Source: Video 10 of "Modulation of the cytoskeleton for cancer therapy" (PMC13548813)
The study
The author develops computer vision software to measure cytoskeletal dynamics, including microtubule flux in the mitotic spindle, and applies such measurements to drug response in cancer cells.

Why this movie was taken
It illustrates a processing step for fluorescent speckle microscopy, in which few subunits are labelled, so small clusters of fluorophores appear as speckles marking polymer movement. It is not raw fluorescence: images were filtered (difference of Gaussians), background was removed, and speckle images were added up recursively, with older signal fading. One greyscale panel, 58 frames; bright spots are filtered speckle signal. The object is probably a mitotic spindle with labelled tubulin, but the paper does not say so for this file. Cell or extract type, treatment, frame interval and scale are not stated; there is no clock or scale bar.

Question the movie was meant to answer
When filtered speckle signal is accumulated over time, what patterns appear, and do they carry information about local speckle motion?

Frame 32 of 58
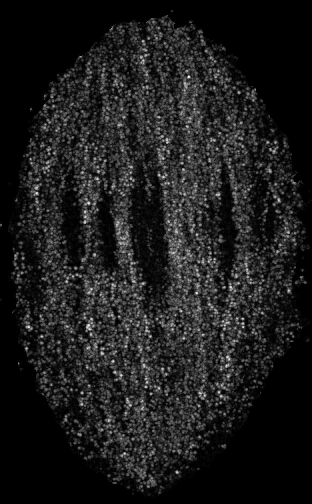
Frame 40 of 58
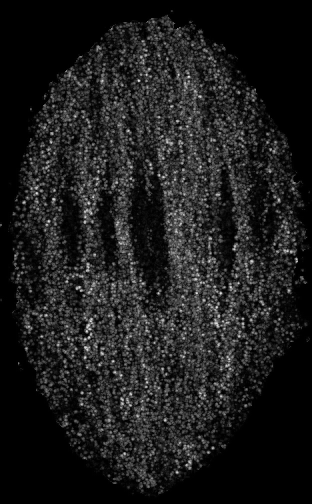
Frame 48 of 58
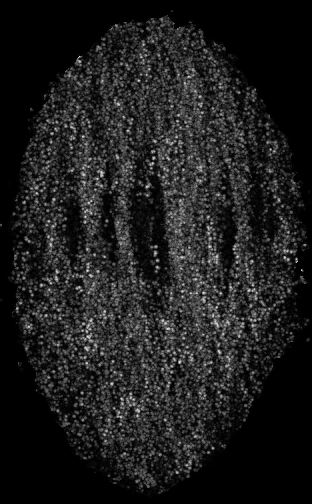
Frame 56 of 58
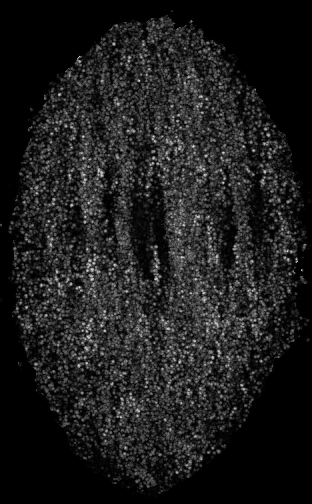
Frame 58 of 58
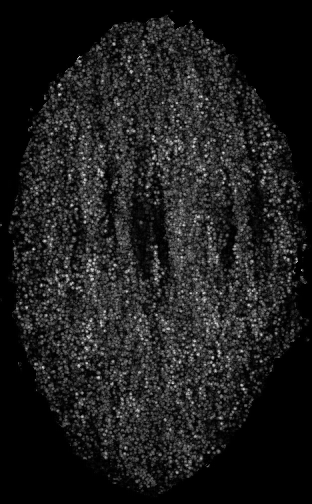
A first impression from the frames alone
A sparse fibre crossing the gap carries paired speckles and may slide more slowly than its surroundings. Seen: a faint dot at frame 44 becomes a few bright axial beads by frame 46, and a longer row reaching the lower end of the gap by about frames 51-56. From the earlier notes: unsummed Supplementary Video 7 shows two speckles moving in tandem with nearly fixed spacing, at about 60% of the pace of most lower-half speckles. Fixed spacing fits marks on one lattice or one tightly linked bundle. Inference: it could be a kinetochore fibre whose flux is partly uncoupled from the surrounding bridging or interpolar microtubules. A tilted fibre would also appear slow in projection. Only one speckle pair supports this.

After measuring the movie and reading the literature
A few speckles crossing a spindle gap separately
A row of bright dots in a dark gap of one spindle is the summed trail of three tubulin speckles, scattered by image-alignment jumps; they drift poleward at a slowish but ordinary speed and close up on each other, so they do not look like fixed marks on one filament.

What cannot be tested comes first: with no kinetochore marker, depth information, scale or clock, this movie cannot say which kind of microtubule carries these speckles. The tests below concern only the row, the spacing and the speed, for three speckles in one gap of one spindle.

The row is real. It starts at frame 44 and reaches the lower end of the gap by about 51-56. Each main frame adds Video 7 frame n+9 (57 of 57 steps), and both main speckles can be followed in Video 6 raw pixels. But it is not a string of marks. Twelve of 18 beads lie on past positions of three speckles, and the trails match beads far better than shifted controls do (53% against 7%). The scatter is made in processing: Video 6 drifts by at most 1.2 px per frame while the speckles appear, whereas Video 7 jumps by up to 8 px. The registration step is the likely source (inference). Anyone reading streaks from the summed movie should know this.

The fixed-spacing claim is contradicted, though not decisively. A-B spacing shrinks from about 17 to 11.5 px in Video 6 (-0.37 +/- 0.08 px/frame) and similarly in Video 7, and A also closes on C. Common motion cancels in these differences. Under a conservative correlated-noise null the trend is p=0.02 over all 12 frames but 0.06 over the first ten. Whether the pair is unusually tandem is unclear, since controls disagree between Videos 6 and 7.

The slow claim is weak. Registered speeds of 2.49, 2.22 and 1.84 px/frame sit at percentiles 20, 20 and 11 of 54 position-matched tracks. In Video 6 a gap track at 2.57 sits at percentile 25 of 8. Scrambled-order controls show that few matched tracks are chance links. Against my reading, all three are slow, and sparse-gap tracks were slower in this window (n=7 against 10), though not in earlier ones. Fixed tilt is untested.

Slower kinetochore-fibre flux is already established with markers in human cells (PMC9364240). The source paper uses streaks to set flow direction and does not discuss this fibre in the passages read; Supplementary Figure S8 could not be opened.

Seen: trail origin, processing jumps, shrinking spacing, middling-slow speeds. Inferred: separate microtubules or slip in a thin bundle. Untested: microtubule class and mechanism.

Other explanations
1. Kinetochore fibre with flux partly uncoupled from bridging microtubules (about 12%). For: slow side of the distribution; a k-fibre/bridging flux ratio of about 0.6 is known in RPE1 cells (1.23 against 2.07 um/min). Against: no marker, speeds not outliers, and three different speeds would need sliding inside the fibre.
2. Two marks on one rigid lattice (about 10%). For: spacing loss is only borderline against a conservative noise null for frames 53-62 (p=0.06), and the pair is more tandem than many neighbour pairs. Against: A-B falls about 30% in two processed versions of the recording and A also closes on C. A rigid rod would need tilt to rise from near 0 to about 45 degrees (inference).
3. Fixed tilt in projection (contributor to slowness, about 10%): untested. It cannot change spacing.
4. Noise or codec artefact alone: rejected. There are codec-like jumps every 15 frames, one at 46, but the spots are in Video 7 and in Video 6 raw pixels.
5. Spindle rocking makes the pair look slow: rejected. Video 6 hardly drifts; jumps are in the aligned version.

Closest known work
PMC9364240 (opened): speckle microscopy in RPE1 spindles, kinetochore-fibre flux 1.23 +/- 0.06 um/min (n=164 speckles), bridging flux 2.07 +/- 0.11 um/min (n=101). Same: single speckles, k-fibre slower than the neighbouring bundle. Differs: kinetochore marker, many speckles and calibrated units there; three unmarked speckles here. Left as new: nothing established, only possible slip within one thin fibre.
PMC13548813 (opened): the source; streak accumulation only.
PMC5845649, PMC9640188, PMC12478053 (abstracts only): k-fibre/bridging-fibre links and flux models.
Older work on regional flux variation and on PtK1 kinetochore flux is recalled from memory; searches did not return it.

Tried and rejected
A first strict tracker gave 11 tracks and crashed. My first reading, that the jumps were whole-spindle jitter, was dropped after Video 6 showed little drift. A translation-only match of Video 7 to Video 6 failed (r about 0.1, spacing values meaningless) because the two are rotated by about 6 degrees; with rotation r is 0.86-0.92. The claim that fixed spacing is firmly excluded was narrowed after the correlated-noise null. The claim that near-tandem pairs are common was dropped because Video 6 did not support it consistently. Sparse-gap versus dense-bundle speed was inconsistent. The step 63-64 has about twice the usual flux in both versions, so the frame interval is probably uneven there.

